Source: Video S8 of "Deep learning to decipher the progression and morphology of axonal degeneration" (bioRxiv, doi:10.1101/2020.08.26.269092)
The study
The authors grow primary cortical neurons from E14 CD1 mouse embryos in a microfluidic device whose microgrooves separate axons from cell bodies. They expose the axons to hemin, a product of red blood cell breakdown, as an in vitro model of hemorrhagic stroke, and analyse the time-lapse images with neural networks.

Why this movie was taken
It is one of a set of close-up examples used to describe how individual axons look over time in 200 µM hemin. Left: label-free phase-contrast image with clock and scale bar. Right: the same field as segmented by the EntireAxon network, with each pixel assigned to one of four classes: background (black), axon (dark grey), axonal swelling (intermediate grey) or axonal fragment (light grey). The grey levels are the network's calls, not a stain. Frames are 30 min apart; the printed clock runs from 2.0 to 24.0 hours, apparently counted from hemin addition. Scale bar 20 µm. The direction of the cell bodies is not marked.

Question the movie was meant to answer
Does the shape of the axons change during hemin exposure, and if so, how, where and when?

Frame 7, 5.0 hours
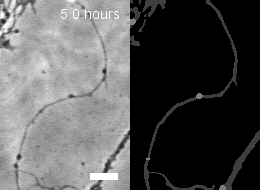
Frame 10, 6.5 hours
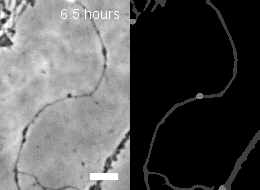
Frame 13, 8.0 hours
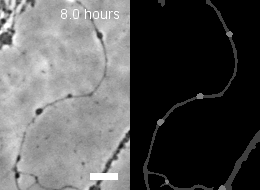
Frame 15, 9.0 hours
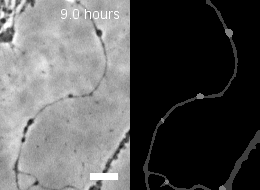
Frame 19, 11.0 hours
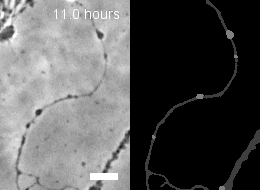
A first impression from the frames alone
Travelling swellings seem to stop repeatedly at the same few places, and the final remnants lie at those places. Seen: on the lower arc, the moving swelling or its leading bead occupies nearly the same point at 7.0, 7.5, 9.0 and 9.5 h. It occupies a second point about 9-10 µm further on at 8.0 h and again, after backing up and returning, at 10.5-11.0 h. A third point, lower down, holds a bead at about 6.0, 9.0, 10.5 and 12.0 h. At 24.0 h the network's two separate fragments and the smaller residual swelling lie within about 1-2 µm of these three points by eye. The larger residual swelling lies where the bead was at 5.5 h. On the upper arm, beads passed at 5.0 and 6.0-6.5 h close to where the two small remnant beads remain at the end. Counterexamples: the 8.5 h position leaves no remnant, and the 10.0 h position lies between sites. Inference: the axon may contain fixed trapping sites (adhesions, microtubule ends, local cytoskeletal defects) that first slow cargo and later decide where pieces survive. The notes describe stalls and remnants but do not link their positions. With few sites and 30-minute sampling, chance alignment is a real possibility.

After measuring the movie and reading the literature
Moving axon swellings may reuse the same stops
In one dying axon, two successive runs of a large moving swelling were photographed at three nearly identical places, which may be chance, and the places the swellings visited do not predict what is left of the axon at the end.

The tests that matter most came out against the claim. If stopping places decided what survives, the places visited by swellings should predict the final shaft. Using only tracked moving swellings, they do not: r=0.03 on the lower arc and 0.04 on the upper arm. An earlier threshold-based measure had suggested they did (0.61 and 0.74), but it also counted dark static shaft. The only other axon that could be tested, in Video S7, shows neither remnant alignment (p=0.77) nor re-use of places (p=0.42): 0 of 1.

What is seen is narrower. On a straightened-axon kymograph of the phase image, with negligible drift, a large swelling is at 35-37 µm from the branch at 7.0-7.5 h, 45.9 at 8.0 h and 55.7 at 8.5 h. A swelling is again at 36.6 at 9.0 h and 35.4 at 9.5 h, passes 41.4, is at 45.4 and 45.3 at 10.5-11.0 h and at 55.7 at 11.5 h, then joins the middle bead. So 3 of 4 distinct places in the second run match the first within 0.6 µm, in one axon. Only 36 µm is a two-frame stop in both runs. Both runs step about 10 µm per frame, so one match favours the next; nulls give p=0.02-0.08, and 0.10 without the shared start. Whether the second run is the same swelling that backed up is unresolved.

The remnants have simpler origins. The mask fragment at 37 µm is a dot present before any swelling came. The one at 45 µm exists only in the last frame, where the phase image is hardly darker than the shaft. The 24.5 and 117 µm remnants are parked swellings, which match their own positions automatically. Circular-shift tests that include the dot and parked swellings do reach p=0.01-0.05. On the lower arc, shaft texture at 2-4.5 h predicts the late texture (r=0.81), and off-axis background varies about a third as much. On the upper arm it does so less well (0.21; 0.58 without the parked bead). What the early densities are, and why swellings stop, is untested.

The paper reports swelling transport and, in its published version, its halting. Figs 4-8 and S3 show no stopping sites. The nearest known result is repeated vesicle pausing at microtubule ends (PMC7873188). What remains new is possible stop re-use by large swellings in one hemin-treated axon. Seconds-scale imaging of many axons with adhesion and mitochondrial labels would decide.

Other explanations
(a) Fixed traps that slow swellings and later decide survival, about 5%. For: an image-threshold occupancy measure correlated with late profile (lower r=0.61, p=0.00; upper r=0.74, p=0.03, partial 0.72; earlier versions r=0.36-0.51). Against: that measure also counts dark static shaft; with tracked moving beads only it falls to 0.03 and 0.04.
(b) Chance alignment of two similar-speed runs at 30-min sampling, about 55% for the repeated positions. For: p=0.10 without the shared start, equal steps. Against: matches within 0.6 µm despite an extra stop; permutation p=0.03.
(c) Mask effects. Seen: the mask marks 36 µm at 8.0-8.5 h after the bead has left, never marks 46 or 56 in transit, and calls the dot a fragment. Explains part of the remnant match, not the bead positions (phase image).
(d) Drift or repeated frames: excluded.
(e) Pre-existing organelles or boutons both slow beads and persist: persistence fits the early-late correlation; slowing is untested. About 15%, overlapping (1).

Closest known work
Nearest: PMC7873188 (opened). Synaptic vesicle precursors in C. elegans pause repeatedly at the same axonal positions, taken as microtubule ends. Same: cargo reuses fixed stops. Differs: small vesicles, second-scale or shorter pauses, healthy axons. Left as new, if real: micrometre-scale swellings in a hemin-treated axon doing so over tens of minutes, one axon.
PMC8534012 (opened): published version of the source; halted swelling transport then granular degeneration; no sites.
PMC9406316 (opened): puff-induced varicosities form where mitochondria already sit. Same: prior local structure predicts where swellings are. Differs: static, reversible, mechanical.
PMC7886671 (opened): varicosity review; varicosities precede fragmentation; nothing on repeat stops in the passages read.
PMC7508847, PMC11581001: abstracts seen only, spheroids after injury.

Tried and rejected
Threshold occupancy as support for traps (r=0.61, 0.74): rejected after tracked-bead occupancy gave 0.03, 0.04. Mask positions as evidence. Free-step p=0.0009: post hoc. Drift or repeated frames. Run-1 bead fusing with the middle bead at 9.0 h: middle bead unchanged (1196 to 1168), so backing up or replacement is likelier, unresolved. S7 re-use (p=0.42) and alignment (p=0.77): negative. S4: one pass, no test. Not possible here: faster sampling, organelle or adhesion labels, more axons with two runs.

